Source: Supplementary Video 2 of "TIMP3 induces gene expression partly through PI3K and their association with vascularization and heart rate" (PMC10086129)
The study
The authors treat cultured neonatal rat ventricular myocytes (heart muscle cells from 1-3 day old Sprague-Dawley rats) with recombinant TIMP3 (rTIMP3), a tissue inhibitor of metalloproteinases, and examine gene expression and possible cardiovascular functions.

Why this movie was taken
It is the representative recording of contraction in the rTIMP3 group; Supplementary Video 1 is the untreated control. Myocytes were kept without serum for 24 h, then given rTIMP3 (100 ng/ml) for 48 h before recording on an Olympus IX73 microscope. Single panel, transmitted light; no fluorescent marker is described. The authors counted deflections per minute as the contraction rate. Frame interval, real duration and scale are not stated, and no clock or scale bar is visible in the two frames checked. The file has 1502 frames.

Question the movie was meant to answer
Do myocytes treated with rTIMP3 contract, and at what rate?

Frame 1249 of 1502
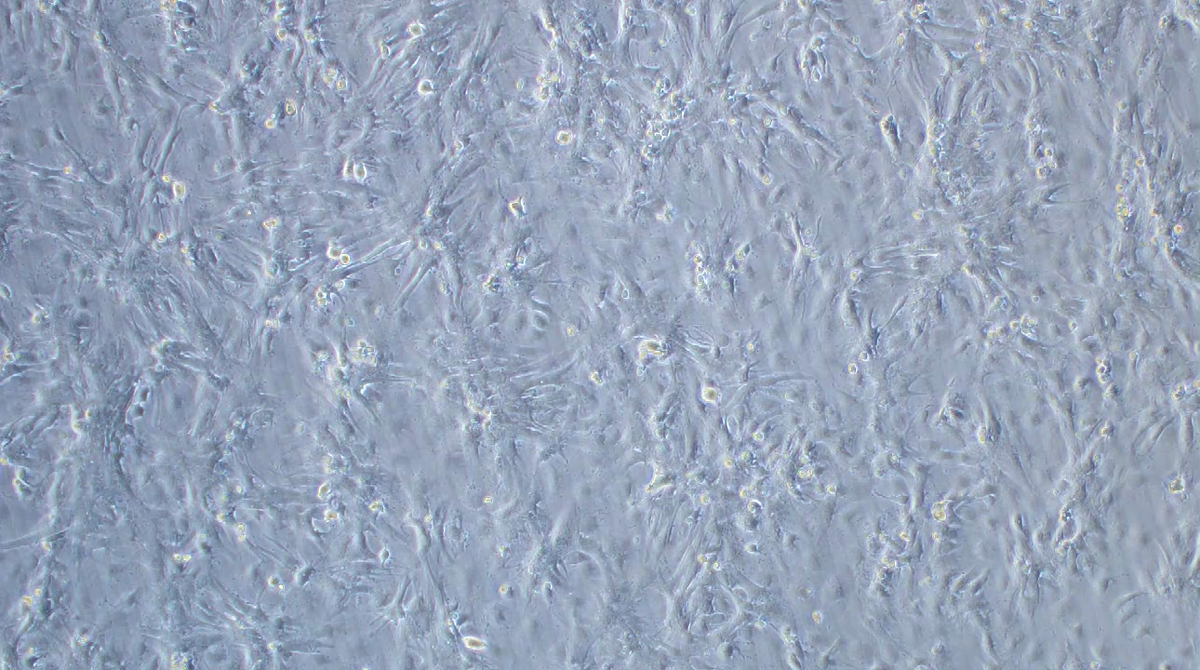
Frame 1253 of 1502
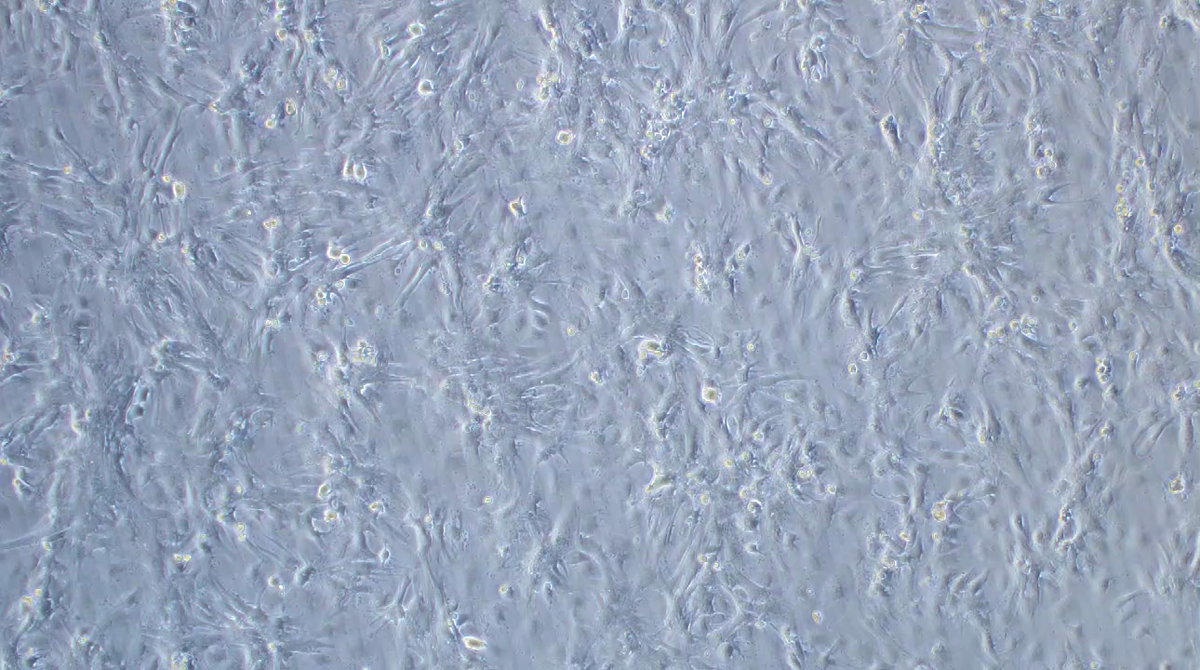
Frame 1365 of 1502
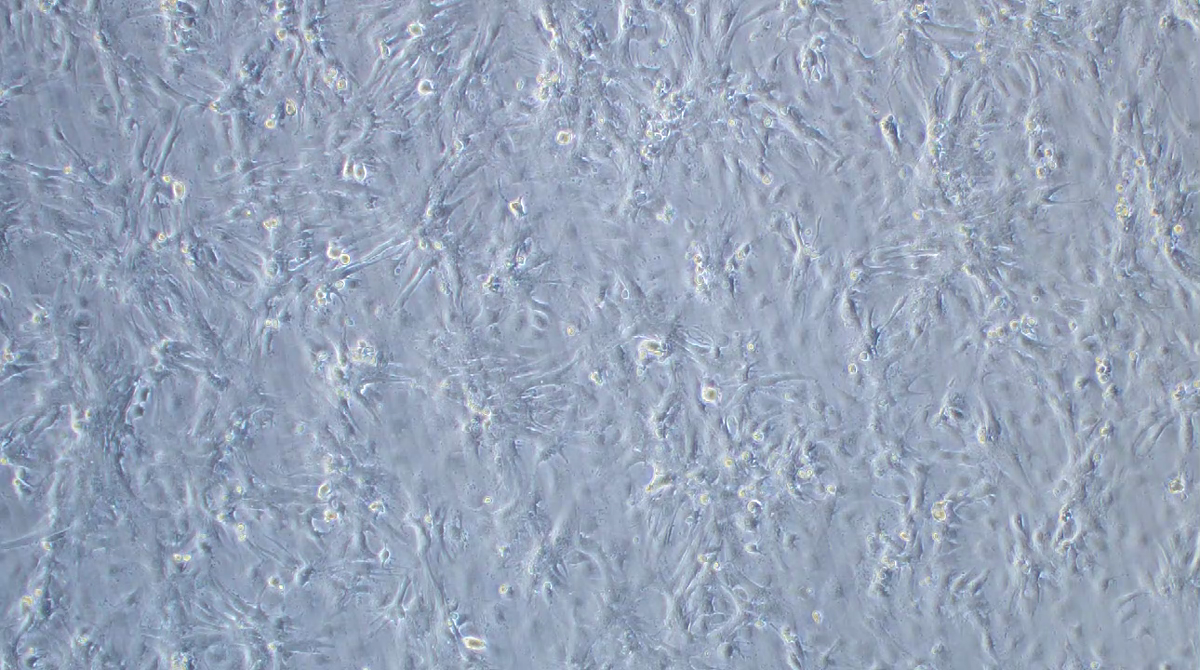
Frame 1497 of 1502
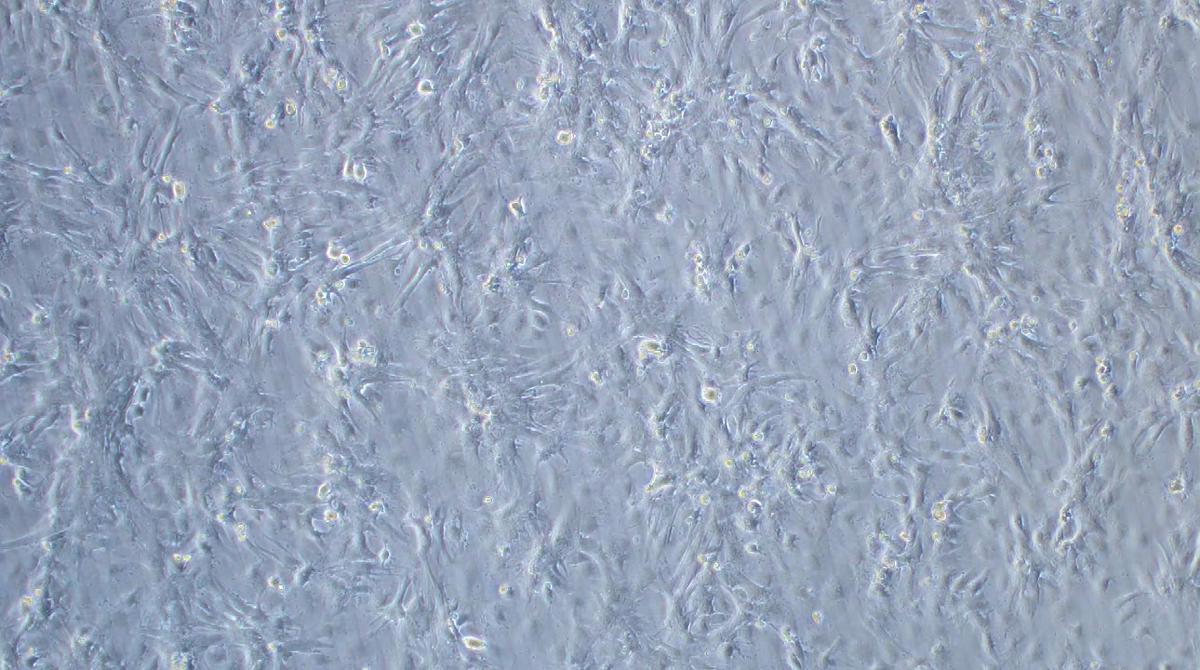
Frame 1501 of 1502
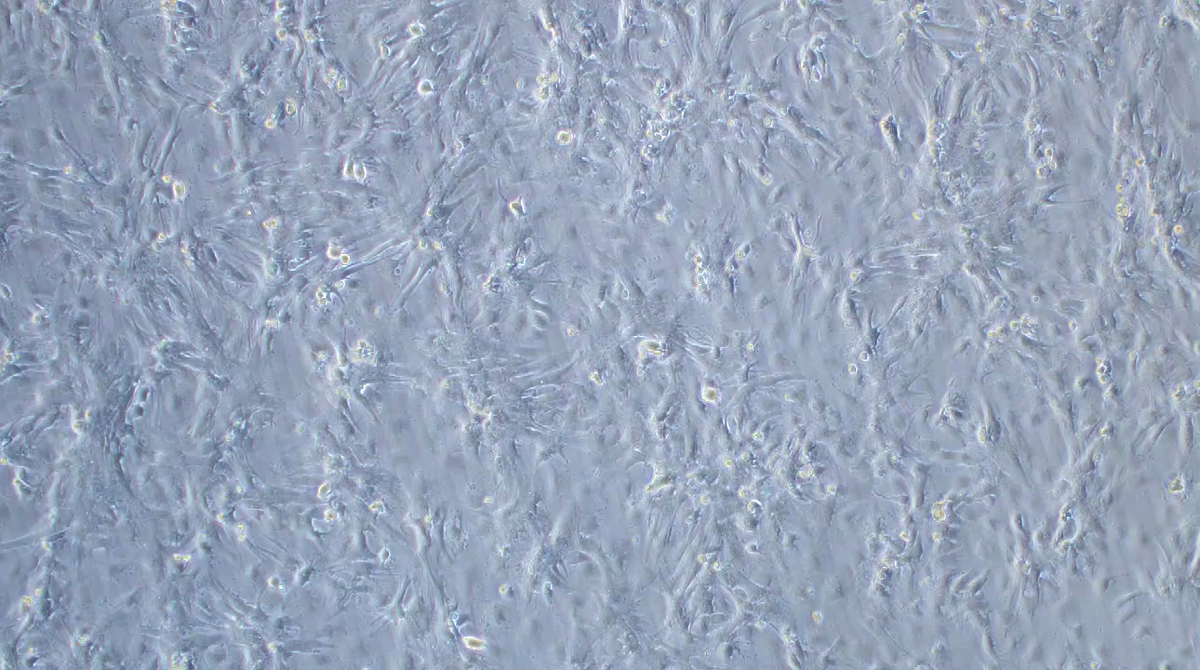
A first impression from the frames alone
A single regional beat recruits about fourteen places, several of them silent until then. The notes find this contraction once in the recording. Several participants had not contracted visibly before, so they were excitable but unpaced. The knot and strand kept their own rhythms, which places a boundary between a connected territory and the rest. A normally silent but connected patch means conduction may fail at its entrance rather than everywhere. A long-period pacemaker outside the field would look the same.

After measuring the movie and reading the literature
Scattered heart cells beat together just once
In one movie of TIMP3-treated rat heart cells, where small groups twitch on separate rhythms, the right third of the field contracted together a single time near the end, and nine to twelve patches taking part had not visibly moved before; why it happened is not known.

One event in one treated movie is all there is; cause and mechanism are untested, and its recurrence cannot be examined.

The treated culture does not beat as a sheet. Small islands contract at their own times, the most regular about every 130-210 frames, and before frame 1405 no more than 18 of 880 tiles were active together. Between about frames 1417 and 1465 the right third contracts once: 41 tiles at frame 1441, against at most 7 there before and 10-11 when each tile is shuffled in time. The excess holds at all seven thresholds tried. Seventeen tiles in nine clusters had been silent. Of 23 tiles active only in this event, 23 lie in the right third, whereas no other window had more than one unique right-side tile. Shift, focus and rigid motion are excluded. The observation is confirmed.

The interpretation is partly supported. Silent patches were able to contract and were normally not recruited: seen. The territory has a limit: seen in the new activity. That outside islands kept their rhythms rests on only 4 of 16 regular tiles; 10 were not due before the end and 2 missed a beat, while one of the 10 beat early. That activation failed at an entrance is inferred. The island near (975,225) contracts first on the right, and its seven earlier peaks recruited at most seven tiles. But other islands were as early, and the first newly active tiles lie at the top edge, so a source outside the field is at least as likely. Neighbouring onsets are not ordered, which speaks against a simple wave.

The control movie contracts as a whole 17 times, with onset spread near 1.3 frames against 11-17 in the event, and contractions half as long. One movie per group cannot separate rTIMP3 from density, non-myocyte content or dish variation. The paper plots rate only; the supplementary cell images show area in sparse cells.

The nearest work I opened shows rat monolayers close to a connectivity threshold, intermittent synchrony across fibroblasts and a source/sink account of regional activation. What remains is one unreported instance. Longer recordings with calcium imaging and stimulation near (975,225) and at the top edge would decide the trigger.

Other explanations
(1) Stage knock, focus shift, codec: against, zero shift, same sharpness, random directions, keyframe jumps at ~250-frame multiples not 1441; <0.02. (2) Chance overlap: against, at every threshold, plus newly active tiles; <0.01 for the whole, although a few rhythmic members may have been coincident. (3) Long-period pacemaker or beat entering from the top or right edge: not excluded, 0.4; earliest new tiles (885,15) 1423 and (1095,45) 1425 favour it, (825,285) 1426 and (1095,495) 1428 soon after do not separate it. (4) Passive pulling by one strong cell: against, scattered hot spots, no common direction; 0.05. (5) Stretch-triggered firing or an external touch or medium flow ~60 frames before the end: no shift seen, not otherwise testable; 0.1. (6) Near-simultaneous but unpropagated firing from a shared input: onset order shows no neighbour coherence (p=0.87), which speaks against a simple wave.

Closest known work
Nearest: PMC6438583 (opened, passages): neonatal rat monolayers with many non-conducting cells conduct through branching myocyte networks up to ~75%, with isolated clusters and modelled unidirectional block. Same: near-threshold connectivity. Differs: paced optical mapping. PMC3123623 (opened, passages): myocytes bridged by fibroblasts conduct about ten times more slowly and sometimes lose and regain synchrony. Same: intermittent coupling; differs: two small chip networks. PMC4452796 (opened, passages): quiescent and spontaneous cells in rat monolayers, tendency to lower Cx43 with more activation sites, source/sink argument; differs: substrate study. PMC4710702 (opening only). What is left as new: one unplotted instance, in a treated culture, of a bounded region with silent patches captured once. One query found no paper on TIMP3 and beat synchrony.

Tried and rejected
Against my reading: no neighbour coherence of onsets (p=0.87), with only a weak linear gradient (R2=0.32, p=0.02, 23 tiles), so no wave is claimed. The onset spread (11-17 frames v median 1.1-1.3 in control) is partly slower contraction (FWHM 27 v 12 frames). My earlier statement that (735,495) and (765,615) show no reset is withdrawn: their last beats, 1387 and 1417, precede the event and their next were not due. Two due beats missed and one early beat outside. Middle-field islands coincide more than shuffled before the event (12 tiles at 829, p<0.01), so they are not wholly independent. Template projection misled for left clusters. The event is hard to see in raw frames. Positive control: the same measure finds 17 control beats. Artefact tests rejected.

